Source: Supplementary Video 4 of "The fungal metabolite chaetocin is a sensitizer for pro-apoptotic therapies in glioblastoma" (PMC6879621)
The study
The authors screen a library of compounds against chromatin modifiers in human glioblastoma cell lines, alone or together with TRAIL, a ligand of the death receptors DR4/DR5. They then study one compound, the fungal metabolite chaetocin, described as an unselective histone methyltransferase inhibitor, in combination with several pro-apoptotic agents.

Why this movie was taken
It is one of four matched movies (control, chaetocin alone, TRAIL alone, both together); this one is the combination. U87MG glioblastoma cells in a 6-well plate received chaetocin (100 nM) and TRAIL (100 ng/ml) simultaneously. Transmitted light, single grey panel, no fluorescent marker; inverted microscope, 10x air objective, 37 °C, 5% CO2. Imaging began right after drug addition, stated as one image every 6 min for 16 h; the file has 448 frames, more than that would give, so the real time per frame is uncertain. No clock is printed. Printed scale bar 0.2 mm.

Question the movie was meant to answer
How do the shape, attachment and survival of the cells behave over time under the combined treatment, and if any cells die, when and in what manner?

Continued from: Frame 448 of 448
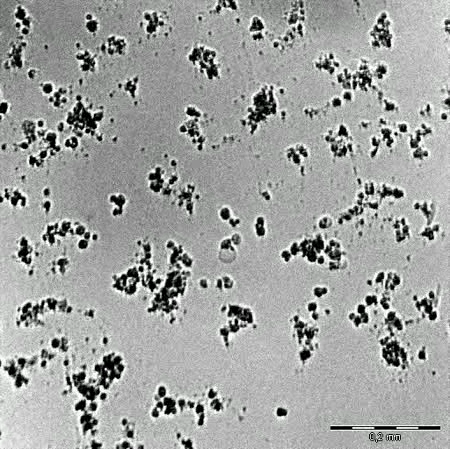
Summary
U87MG cells depend on adhesions and a tensed cytoskeleton to spread, crawl and divide. TRAIL activates DR4/DR5 and caspase-8, and chaetocin may lower the barrier to effector caspases; neither step is visible here. Only every third frame is a new exposure and the two between are blends, so 448 frames hold 150 exposures. At the stated 6 min this is about 2 min per frame and 14.9 h in all.

Through frame 54 (1.8 h) most cells stayed attached and motile, and some apparently divided. By frame 76 (2.5 h) single cells retracted and blebbed without respreading. The area of spread, textured cells peaked near frame 73, began to fall by 103 (3.4 h), was half-way to its later plateau at 145 (4.8 h) and nine-tenths there at 199 (6.6 h). Individual collapses often took one or two exposures (about 6 to 12 min), but onsets were spread over hours, probably reflecting different thresholds. By frame 241 (8.0 h) few spread cells remained; late holdouts contracted by frame 295 (9.8 h), with one pale shape lost by 351. Corpses then clumped and shifted, and a few paled, without visible recovery.

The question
The movie answers the descriptive question clearly, but the mechanism only partly. Under the combination, attached spindles (frame 1) retract, round, bleb and break into grape-like clusters, and spread cells are nearly all lost by the end. Visible death starts patchily around frames 54–76, most of it falls between about 100 and 200, and it is nearly complete by 241–295. The manner looks apoptotic, with possible secondary necrosis late (351–448).

The matched movies add the comparison. Long, dark outlines fall from nearly 70 to 4 in this field, but rise to 79 without drugs, end at 66 with TRAIL alone (scattered lobed corpses among spread cells) and at 40 with chaetocin alone (more round cells late). Together the drugs kill far more completely than either alone in these fields. One field per condition cannot establish formal synergy, and outlines cannot prove viability, caspase activity or complete killing.

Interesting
First, touching neighbours sometimes collapsed within one or two exposures of each other (97–112, 190–193). In HeLa cells given TRAIL with cycloheximide, recently divided sisters die almost together [PMC4207462]; here contraction may also pull neighbours loose, and chance remains possible. Low confidence. Lineage tracking with a caspase-8 reporter, compared with shuffled neighbour pairs, would test this.

Second, rounding and death can be far apart. One central cell rounded by frame 169 and stayed a single ball for about six hours before it became lobed near 352, while two others shortened, re-extended and then collapsed (76–112, 142–160). The delays are well supported, but their cause is not: mitotic arrest, early adhesion loss or an aborted death attempt could each fit. A histone reporter combined with caspase and mitochondrial-permeabilisation reporters would separate these.

Third, that same central cell then paled and carried a lasting translucent blister (about 355–448). Energy failure with membrane detachment is probable, but an intact fluid-filled bleb is possible, as is lytic conversion through gasdermin E, which drives secondary necrosis in some cells [PMC5216131] but was dispensable in Jurkat and THP-1 cells [PMC6288192]. A ring-like body at left whose pale centre came and went (199–388) warns that paling alone is not lysis. Moderate confidence in the blister, low in the mechanism. Propidium iodide imaging, LDH release and gasdermin E knockout would test it.

